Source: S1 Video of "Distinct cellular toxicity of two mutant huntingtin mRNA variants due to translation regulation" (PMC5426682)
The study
The human HTT gene makes two mRNAs that encode the same protein but carry a short or a long 3′ untranslated region (3′UTR). The authors express the exon 1-encoded huntingtin fragment, with a normal (23) or expanded (145) glutamine tract, from constructs with either 3′UTR, and compare them in cultured cells.

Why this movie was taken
It is one of four matching movies, one per construct. Here HEK293 cells were transfected with pExon1Q23-Kaede-A: the normal 23-glutamine fragment tagged with Kaede, with the short 3′UTR. Kaede is made green and turns irreversibly red under 405 nm light. About 24 h after transfection, existing Kaede was photoconverted for 2 min; the green channel (488 nm excitation) was then imaged to report Kaede made after conversion. Single panel, live confocal, 40X oil objective, 37°C; by the methods, one frame every 10 min for 8 h (49 frames). No clock or scale bar is visible in the frames supplied.

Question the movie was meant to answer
After photoconversion, does green fluorescence in the cells change over time, and if so, how fast and where?

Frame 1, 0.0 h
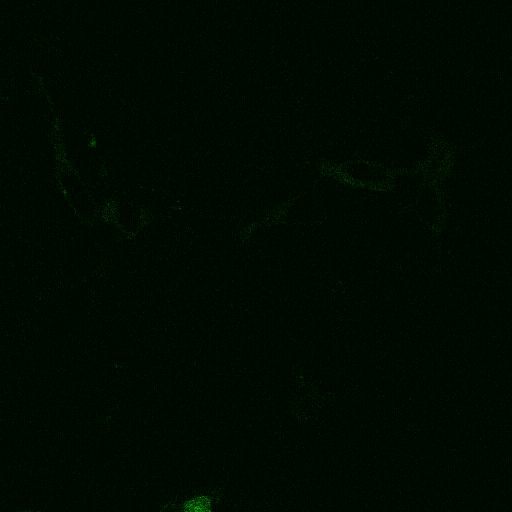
These HEK293 cells are translating a plasmid-encoded mRNA with the short HTT 3′UTR into the normal, 23-glutamine exon 1 fragment fused to Kaede. A 3′UTR lies outside the coding sequence, but it can bind proteins and microRNAs that set how long an mRNA lasts, where it sits and how often ribosomes read it. Photoconversion resets the count: old Kaede is permanently red, so added green should report molecules translated and folded, with matured chromophores, since the pulse. The green level is a balance of synthesis and maturation against degradation and bleaching, not synthesis alone.

The cells now start with little green protein. Only a few elongated cells and processes emerge, and mostly after strong brightening, which fits efficient conversion. The remaining faint signal is probably Kaede that escaped conversion, perhaps with some already maturing. In one spindle-shaped cell it surrounds a dark oval, probably the nucleus, so the fusion appears mainly cytoplasmic; Kaede forms tetramers, which may be too bulky to enter readily. A cell at the edge of the field is brighter, through higher expression, poorer conversion or greater thickness; one frame cannot say. Untransfected neighbours would be invisible here. This is the baseline against which any recovery must be judged.

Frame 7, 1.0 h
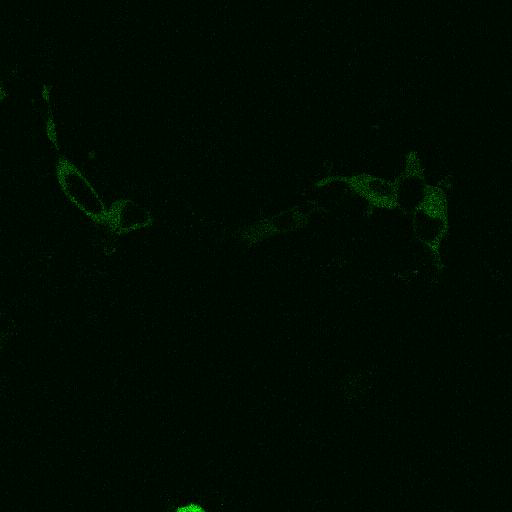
The transfected HEK293 cells are refilling their cytoplasm with green Exon1Q23-Kaede. The rise is visible by the first 10-minute frame and continues through the hour, by which time cytoplasm in both main groups is three to four times brighter above background, so the short-3′UTR mRNA is probably being translated actively. It appears in two separate cell groups before their shapes change much, so contraction or a focus shift alone is unlikely to explain it; later, retraction and thickening in the right-hand cluster may add brightness. One correction: chains made before the pulse but not yet fluorescent would escape conversion, so some early green may be their delayed maturation.

Accumulation is uneven: one elongated cell between the groups only about doubles, probably from lower expression or a different focal depth. The protein spreads diffusely around dark ovals, most likely nuclei, and into thin processes, without obvious inclusions, as expected for 23 glutamines. In other work, huntingtin's first 17 residues promote nuclear export (PMC11753208), which may add to tetramer size in keeping it cytoplasmic.

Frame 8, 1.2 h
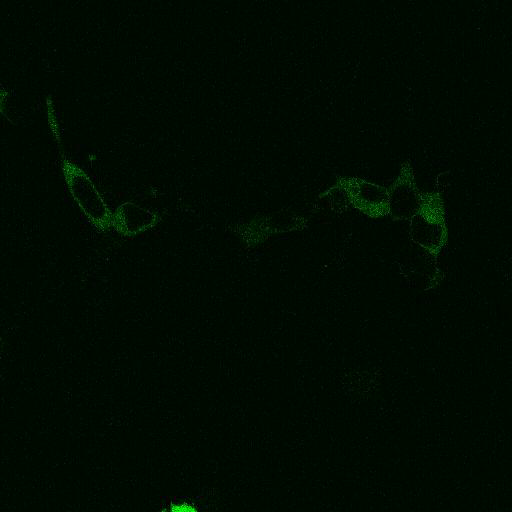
The HEK293 cells keep adding green Exon1Q23-Kaede while they rearrange their cytoplasm. Over these ten minutes the cytoplasm brightens by roughly 10–20% in every tracked cell, including the dim one between the groups, and the area each group fills in section hardly changes. A gain shared by separate cells at constant area fits continued translation and chromophore maturation better than local thickening, though many outlines moved together and a small focus shift could contribute.

In the right-hand cluster, one cell gathers fluorescent cytoplasm around its dark nucleus as its side process shortens, while the lowest cell's tail now ends in a faint, fan-like foot, probably an actin-driven protrusion. In the left group, the spindle cell's beaded process looks smoother and its neighbour is rounder.

The soluble fusion fills these changing volumes, so one brighter patch can still mean thicker cytoplasm rather than faster translation; the whole-cell gain is the better guide. The nuclei stay dark and no inclusions appear, so the fusion remains mostly cytoplasmic and diffuse.

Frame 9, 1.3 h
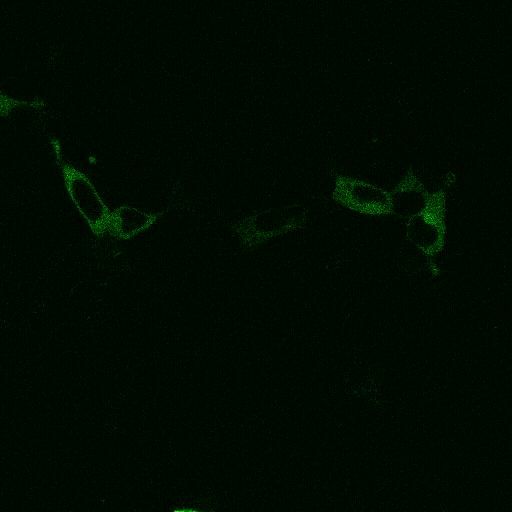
The HEK293 cells remodel quickly while their green Exon1Q23-Kaede keeps rising: cytoplasm in the two main groups is again about 15–20% brighter than ten minutes before, and the dim middle cell edges up. The rise matches the previous interval, so accumulation is steady rather than stalled, although it is a net gain after degradation and bleaching.

The spindle cell's process now appears less than half its former length, while the body and nucleus barely move. This suggests the process lost adhesion and was pulled in, probably by actomyosin, although part may have left the thin optical section. Meanwhile, a cell at the left edge sends a blunt-tipped process into view, and the spindle cell's rounded neighbour now tapers to a point.

In the right-hand cluster, the cell that was losing its side process now ends bluntly and covers less area, so some of its gain may be thickening. The lowest cell's fan-like foot has narrowed, so that protrusion was short-lived. The dim cell between the groups now shows a dark, probably nuclear oval.

The fusion remains diffuse, mainly outside the nuclei, without clear inclusions.

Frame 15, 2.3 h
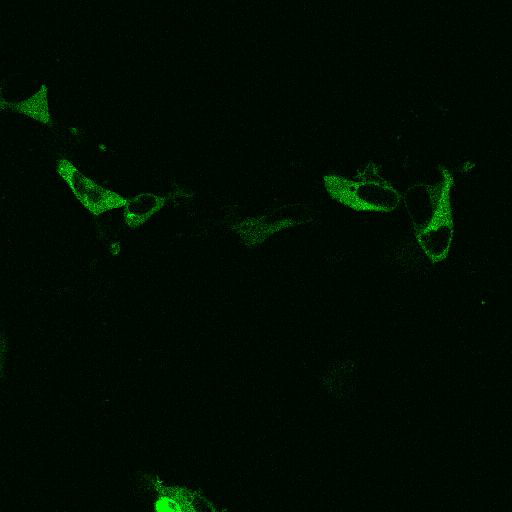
The HEK293 cells are still accumulating green Exon1Q23-Kaede, and nearly in step: over this hour cytoplasm roughly doubles in both groups and in the dim cell between them, with a gain in almost every frame and larger steps after about 1.7 h. The dim cell adds less in absolute terms but about the same fold. A parallel rise in separate cells fits continued translation of the short-3′UTR mRNA and chromophore maturation outpacing loss. By now, most chains caught immature by the pulse have probably matured, so new synthesis should account for more of the gain.

Shape still contributes: the spindle cell draws in its process, shortens and probably thickens, and its contact with its neighbour narrows to a point. The left-edge cell advances and spreads a triangular front, yet also brightens. Faint signal now crosses the spindle cell's nuclear area, more likely cytoplasm above or below it than import, since other nuclei stay dark. A brighter fleck in its neighbour, beside their contact, grades into the cytoplasm and is not evidence of an inclusion. The very bright bottom cell is moving into view, so its apparent gain cannot measure synthesis.

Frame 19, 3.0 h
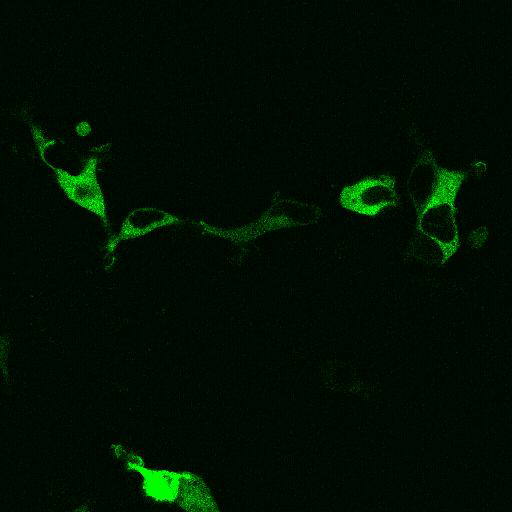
The HEK293 cells keep adding green Exon1Q23-Kaede while linking into a loose chain. The cytoplasm is moderately brighter in both groups, and the dim middle cell gains signal even as it stretches, so thickening alone is an unlikely cause there. Continued translation from the short-3′UTR mRNA still fits best. In the right cluster, the leftmost cell compacts around its nucleus, so part of its gain is probably shape.

The left-edge cell holds its triangular front until 2.7 h, then narrows within ten minutes to a strand reaching the spindle cell, which later sends up a new process. The spindle cell and its neighbour lose their broad contact and meet again at a lower tip, while the neighbour and middle cell extend toward each other. Contact does not establish cytoplasmic continuity.

The spindle cell's nuclear haze comes and goes, supporting shifting cytoplasm in the section over import, and its neighbour's fleck does not persist as a distinct inclusion. The bottom cell is saturated, so it cannot report further synthesis.

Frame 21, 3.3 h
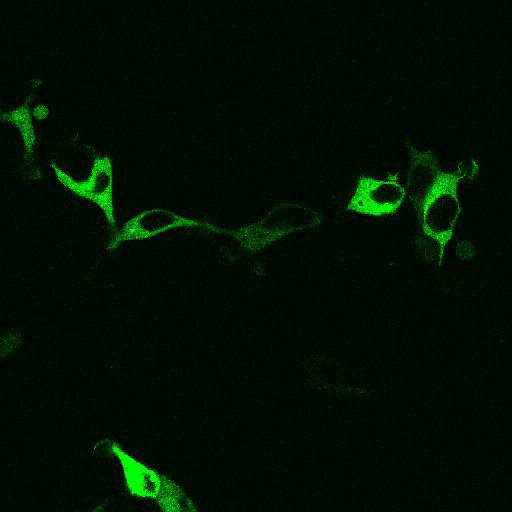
The HEK293 cells remake their contacts while Exon1Q23-Kaede keeps accumulating, by about a tenth overall in 20 minutes. The compact right-hand cell gains most: its cytoplasm brightens by about a quarter although the cell does not shrink in section. Continued synthesis therefore fits, with thickening in depth a possible contributor. The spindle cell and its neighbour together gain about a tenth, with shape changing at the same time.

The strand between the left-edge and spindle cells still holds at 3.2 h, but by 3.3 h it has parted and the left-edge cell has withdrawn, leaving the spindle cell a pointed stub. Tension probably pulled the adhesion apart, so no lasting cytoplasmic bridge is evident there. The neighbour lengthens its process to the middle cell, which draws in its own and broadens.

The spindle cell's dark nucleus becomes sharp and shifts toward its upward arm, strengthening the case that the earlier haze was cytoplasm in the optical section, not import. Thin curved rims at several cell tips change within ten minutes, probably ruffles or blebs.

A small dark spot in the compact cell excludes the fusion; it may be a vacuole, the opposite of a bright inclusion.

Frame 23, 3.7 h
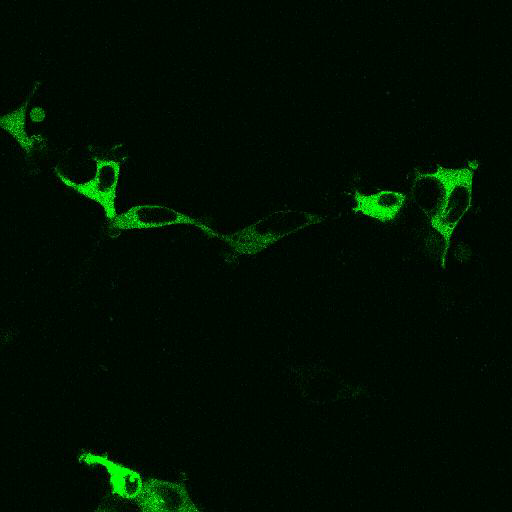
The HEK293 cells keep pushing out and withdrawing cytoplasm, and summed signal from the main cells does not rise. The unsaturated middle cell is the exception: its in-section green Exon1Q23-Kaede grows by about a tenth and its cytoplasm brightens by about a quarter at nearly constant area, so synthesis there probably still outpaces loss.

The bottom cell shows the remodelling best: its thin curved tip becomes a ragged tuft by 3.5 h, then a thick, filled arm as its body narrows. That supports the rim having been a protrusion, probably a ruffle, which soluble fusion then filled. The compact right-hand cell shrinks in section and ends in short spikes, perhaps retraction fibres. Its dark spot is no longer visible, so the vacuole was transient or left the section.

The tailed cell beside it extends an arm across the top of its dim neighbour's dark oval. The spindle cell likewise cups a dark space between two arms, perhaps an unlabelled neighbour. Contacts along the left-to-middle chain hold.

Faint round bodies fade elsewhere, so cell height or focus also shifted. The fusion remains mostly cytoplasmic. A bright curve across the tailed cell's nucleus is probably a fold containing cytoplasm, not an inclusion.

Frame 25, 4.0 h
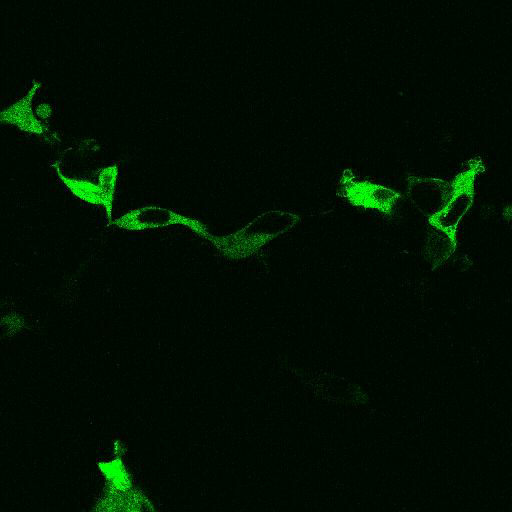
The HEK293 cells move cytoplasm between arms and cell bodies while green Exon1Q23-Kaede still creeps up. The middle cell, far below saturation, again gains about a tenth of its signal without changing area, and signal summed over the main cells is also about a tenth higher. Slow net synthesis is the likelier cause in the middle cell; elsewhere changing shape and depth could account for the rise.

The bottom cell pulls in its filled arm and becomes a compact wedge, leaving a small upright tuft, so that protrusion lasted only minutes. At the outer tips of the compact and tailed right-hand cells, spikes or a single knob give way to clusters of hollow-looking rims. These are probably ruffles or blebs, in which actomyosin and the membrane reshape the cell edge.

The tailed cell narrows, and the curve across its nucleus disappears, which supports a cytoplasmic fold over an inclusion. Its dim neighbour's dark oval keeps a thin fluorescent rim, probably that cell's own scant cytoplasm. The spindle cell thickens one arm as its nuclear outline blurs, again fitting cytoplasm shifting through the section.

The middle cell gathers cytoplasm away from its nucleus and sends a fine thread toward the compact cell; no join is evident. The fusion remains diffuse and mainly cytoplasmic.

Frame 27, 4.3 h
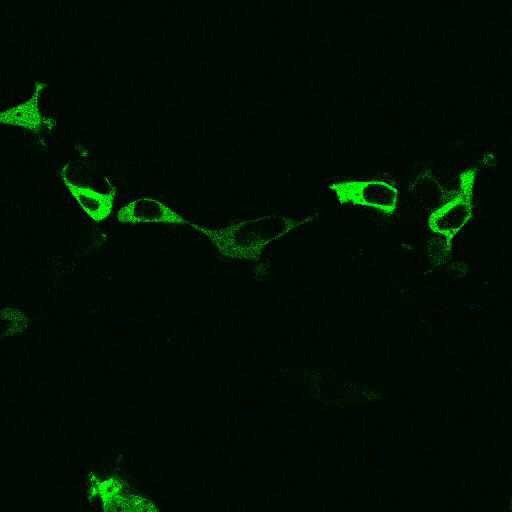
The HEK293 cells are loosening their chain as tension and cell shape shift, with no gain in green Exon1Q23-Kaede that stands out from remodelling. The spindle cell keeps only a thread at its lower tip at 4.2 h. By 4.3 h it has rounded off there and its neighbour ends bluntly across a gap, so that contact has probably parted. The neighbour's broad join to the middle cell thins to a fine strand, while the middle cell stretches a tapered arm toward the compact cell without reaching it.

The spindle cell's nucleus opens as a dark slit, then an oval within the main body, separate from the space cupped by its arms; that supports an unlabelled neighbour there. The compact cell's frilled edge smooths within ten minutes, as expected for ruffles or blebs. Its nucleus and the tailed cell's show wider, clearer outlines, through flattening or a focus shift.

The fusion stays excluded from nuclei, without clear inclusions. A small dark spot in the left-edge cell is probably a vacuole.

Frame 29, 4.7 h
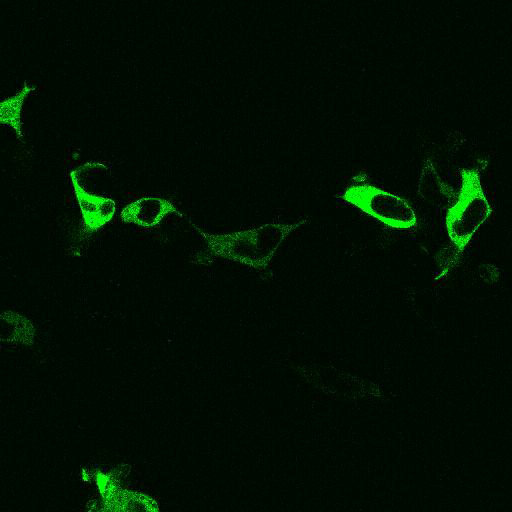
The two right-hand HEK293 cells now hold visibly more green Exon1Q23-Kaede in section: the compact and tailed cells brighten even as their outlines and dark nuclei broaden. Bulk contraction alone would not readily give that, so continued translation from the short-3′UTR mRNA is plausible. However, the middle cell does not brighten, and the gain is abrupt, so thickening or a focus shift probably contributes.

The compact cell throws up frilled rims at 4.5 h, then smooths into an ovoid with a short spike and a faint tuft, another brief round of ruffling or blebbing. The neighbour's strand to the middle cell holds at 4.5 h, but by 4.7 h the neighbour has shortened and a gap appears, so that link has probably parted. The left-edge cell keeps withdrawing.

The spindle cell curls one arm over the cupped space, while a cytoplasmic strand divides its dark interior, perhaps across a folded nucleus or beside a vacuole. The bright sliver below the tailed cell is probably its tail tip in section, not an inclusion.

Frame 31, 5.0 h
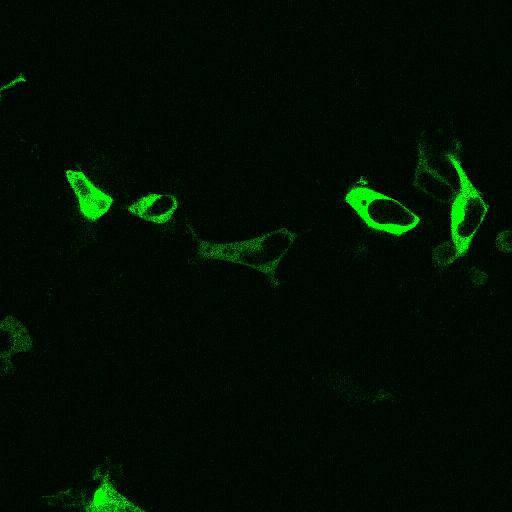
The HEK293 cells are shortening their links and repolarising, while the brightness gained by 4.7 h in the compact and tailed cells persists. That makes a momentary focus shift a weaker explanation and accumulated Exon1Q23-Kaede a better one, but no clear further rise is visible, and the compact cell is probably too near saturation to show one.

The spindle cell draws in its curled arm to a short hook by 4.8 h, then becomes a compact wedge. Actomyosin contraction probably drives this, and the thickening blurs its dark interior. Its neighbour loses the taper toward the middle cell and points toward the spindle cell instead, with its nucleus now at the opposite end; the wider gap confirms that link has parted. The middle cell narrows and puts out a small foot.

A hollow rim at the tailed cell's tip appears at 4.8 h and has collapsed by 5.0 h, probably a bleb or ruffle. The sliver below it vanishes, supporting a tail tip in section. A small dark spot beside the compact cell's nucleus is probably a vacuole; no inclusions appear.

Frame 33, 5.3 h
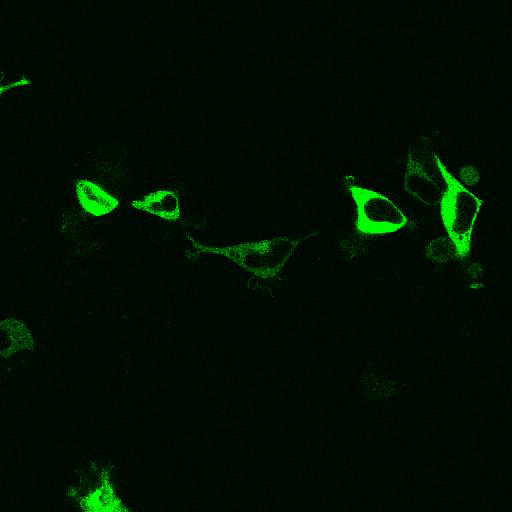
The HEK293 cells are contracting and shifting cytoplasm around their nuclei, and no gain in green Exon1Q23-Kaede stands apart from those shape changes. The spindle cell shows a deep dark interior at 5.2 h, then compacts into a half-moon with only a dim slit, so its brightening is probably thickening. The middle cell pulls in its foot, leaving fine looping threads, probably retraction fibres or ruffle edges, while a thin process still points toward the compact cell without a visible join. Fluorescence gathers beside its nucleus, but the patch is diffuse and grades into the cytoplasm, unlike a compact inclusion.

The compact cell changes from an ovoid to a triangle, and its tip tuft becomes a small hook. Its dark spot lasts to 5.2 h, then disappears, while small dark spots appear in the tailed cell's tail; both are probably vacuoles. The sliver below that tail returns, separate from it, so my tail-tip reading is less secure; it may belong to another cell. A dim round body newly beside the tailed cell could be a bleb or a rounded cell; its origin was not seen.

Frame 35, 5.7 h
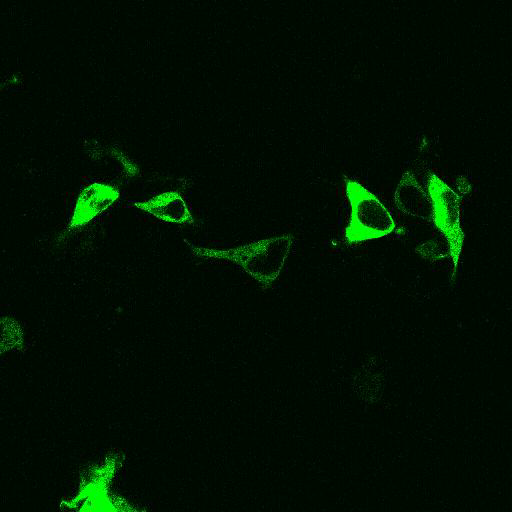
The HEK293 cells are repolarising and redistributing cytoplasm, again without a rise in green Exon1Q23-Kaede separable from shape. The spindle cell opens from a half-moon into a polygon at 5.5 h, then a teardrop drawn into a tail. A rod-like process also sharpens above it, probably its own arm, although no clear join shows. The middle cell loses its thin process toward the compact cell and its looping threads by 5.5 h. Its patch beside the nucleus stays, at about twice the brightness of its typical cytoplasm. It remains broad and diffuse; thicker cytoplasm or a perinuclear compartment could explain it, and nothing marks which.

The compact cell throws out a spike at 5.5 h that is only a spot by 5.7 h, a brief protrusion. The tailed cell's tail reaches the sliver at 5.5 h before tapering without it, which restores the tail-tip reading. Its nuclear area hazes and its vacuole-like spots vanish as it narrows, probably because cytoplasm overlaps the section. The round body beside it shrinks and becomes uneven, compatible with a collapsing bleb, though a cell leaving focus remains possible. The left-edge cell has nearly withdrawn from view.

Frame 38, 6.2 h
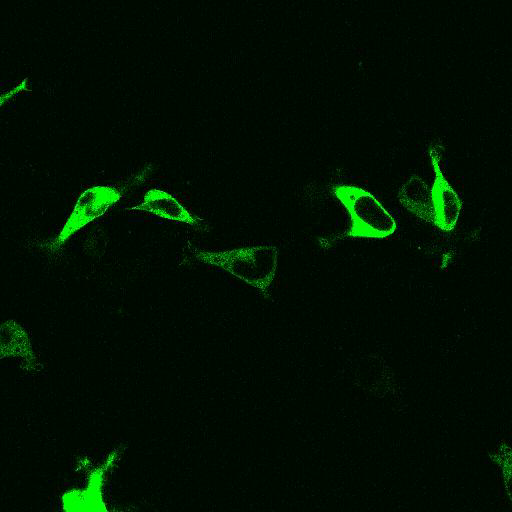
The HEK293 cells are reversing polarity and probing their surroundings, with no gain in green Exon1Q23-Kaede separable from shape and focal depth. The tailed cell changes most: its long tail is gone by 5.8 h, leaving a blunt end. By 6.0 h its opposite end has pushed out a frilled arm, which narrows to a stalk with a ruffled tip by 6.2 h. Actomyosin contraction at the old rear and actin assembly at the new front probably drive this. The sliver outlasts the tail, so it is more likely a shed fragment or part of another cell than the tail tip I favoured.

The compact cell becomes a crescent, and its lower foot fills by 6.0 h, then thins to a faint tuft. Its vacuole-like dark spot returns. The spindle cell lengthens, and the process above it now lines up with its upper end, supporting its own arm. The left-edge cell reaches back into view, and another transfected cell enters at the right edge. Nuclei remain dark, without clear inclusions.

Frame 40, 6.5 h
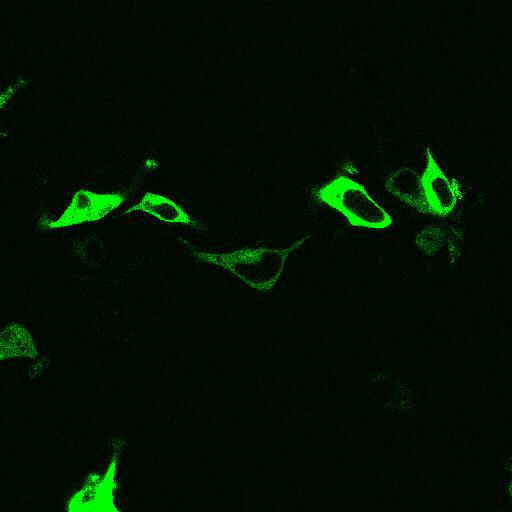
The HEK293 cells are exchanging one set of protrusions for another, with no gain in green Exon1Q23-Kaede separable from shape. The tailed cell's new front does not last: its ruffled stalk shortens to a point by 6.3 h, and by 6.5 h a frilled cluster emerges from its flank beside the nucleus, probably ruffles or blebs. The compact cell withdraws its lower foot and fills out its opposite end, where fine curved threads come and go. The middle cell loses its lower foot by 6.3 h, then sends an arm toward the compact cell within ten minutes, without joining it.

The spindle cell flattens along its lower edge, while the process above it fades except for a bright tip, probably because its shaft left the section. The bottom cell briefly shows a dark oval, either nucleus or vacuole, then irregular dark patches; its cytoplasm remains saturated.

A dim round body comes clearly into section below the tailed cell. It lies where a similar one rested against that cell's lower end until the tail withdrew, so it is probably a separate, weakly expressing cell moving through focus. It is not the body that shrank at the tailed cell's flank by 5.7 h, and so says nothing about whether that was a bleb. Clear nuclei remain dark, without convincing inclusions.

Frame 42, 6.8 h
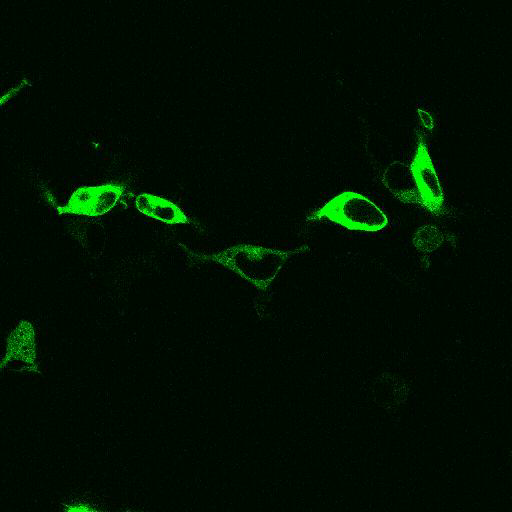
The HEK293 cells are swapping protrusions again, with no gain in green Exon1Q23-Kaede separable from shape: the unsaturated middle cell stays about as bright, and the compact cell is too near saturation to tell. The tailed cell loses its flank ruffles by 6.7 h as faint tufts appear beyond its pointed tip; by 6.8 h a closed, hollow rim lies there. This is probably a ruffle or bleb joined to the tip outside the section, so protrusive activity has shifted to that end. The compact cell rounds off its frilled end, then draws out a small foot toward the middle cell without joining it.

The spindle cell and its neighbour each show two dark spaces from 6.7 h, probably a nucleus with a vacuole or a lobed nucleus; neither cell was seen dividing. The neighbour's taper toward the spindle cell is gone by 6.8 h, leaving thin loops in the gap. The round body below the tailed cell gains a clear rim and a small tuft, which further favours a separate cell. No convincing inclusions appear.

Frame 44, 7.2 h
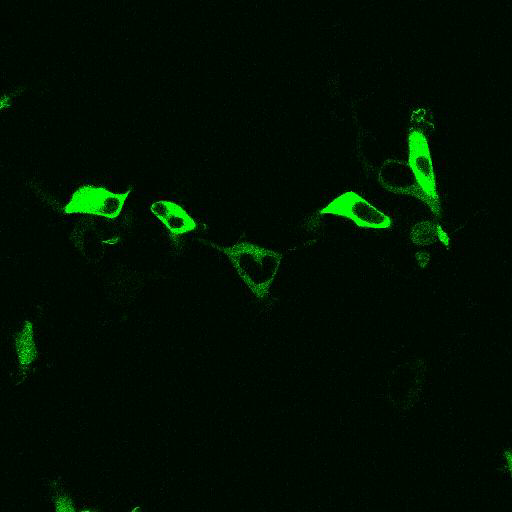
The HEK293 cells are drawing in their longest arms and compacting, so any gain in green Exon1Q23-Kaede again cannot be separated from shape. The middle cell shows the order: it extends both arms and a frilled foot at 7.0 h, then thins the arms and contracts into a triangle by 7.2 h. The bright patch beside its nucleus, present since 5.3 h, still notches the nuclear area. That persistence suggests a stable perinuclear cytoplasmic region indenting or overlapping the nucleus, though its identity is unmarked. A cell low at the left edge brightens as it narrows, as expected for thickening.

The spindle cell loses one dark space by 7.0 h and keeps one round one, which favours a nucleus plus a transient vacuole over a lobed nucleus. Its neighbour keeps both, clearly divided, so two nuclei or lobes remain possible there. The tailed cell's hollow rim fades, then a frilled cluster replaces it, supporting repeated ruffling or blebbing.

A bright sliver returns beside the round body, and another forms beneath the spindle cell from a diffuse patch. Both are probably cell edges in section, not inclusions.

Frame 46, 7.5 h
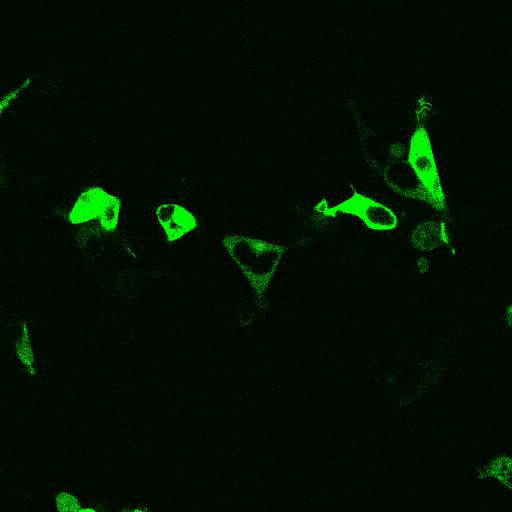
The HEK293 cells are contracting their bodies while sending out short-lived protrusions, and no gain in green Exon1Q23-Kaede stands apart from shape: the unsaturated middle cell keeps similar brightness as its arms come and go. It has lost its process toward the neighbour by 7.3 h, when it extends an arm toward the compact cell, but withdraws that arm by 7.5 h without joining it. The compact cell meanwhile pushes an arm the other way; a thin curve ahead of its tip at 7.3 h gives way to a frilled, hollow end, probably a ruffle, and a spike rises from its flank.

The tailed cell's frilled cluster fades, then returns on a thin stalk, which supports its being joined to the tip all along. The spindle cell compacts into two lobes, its nuclear outline blurring as cytoplasm probably overlaps the section.

The neighbour's lower dark space shrinks into small spots while the upper stays clear, which favours a nucleus plus vacuoles over two nuclei, though a lobe leaving focus remains possible. No inclusions appear.

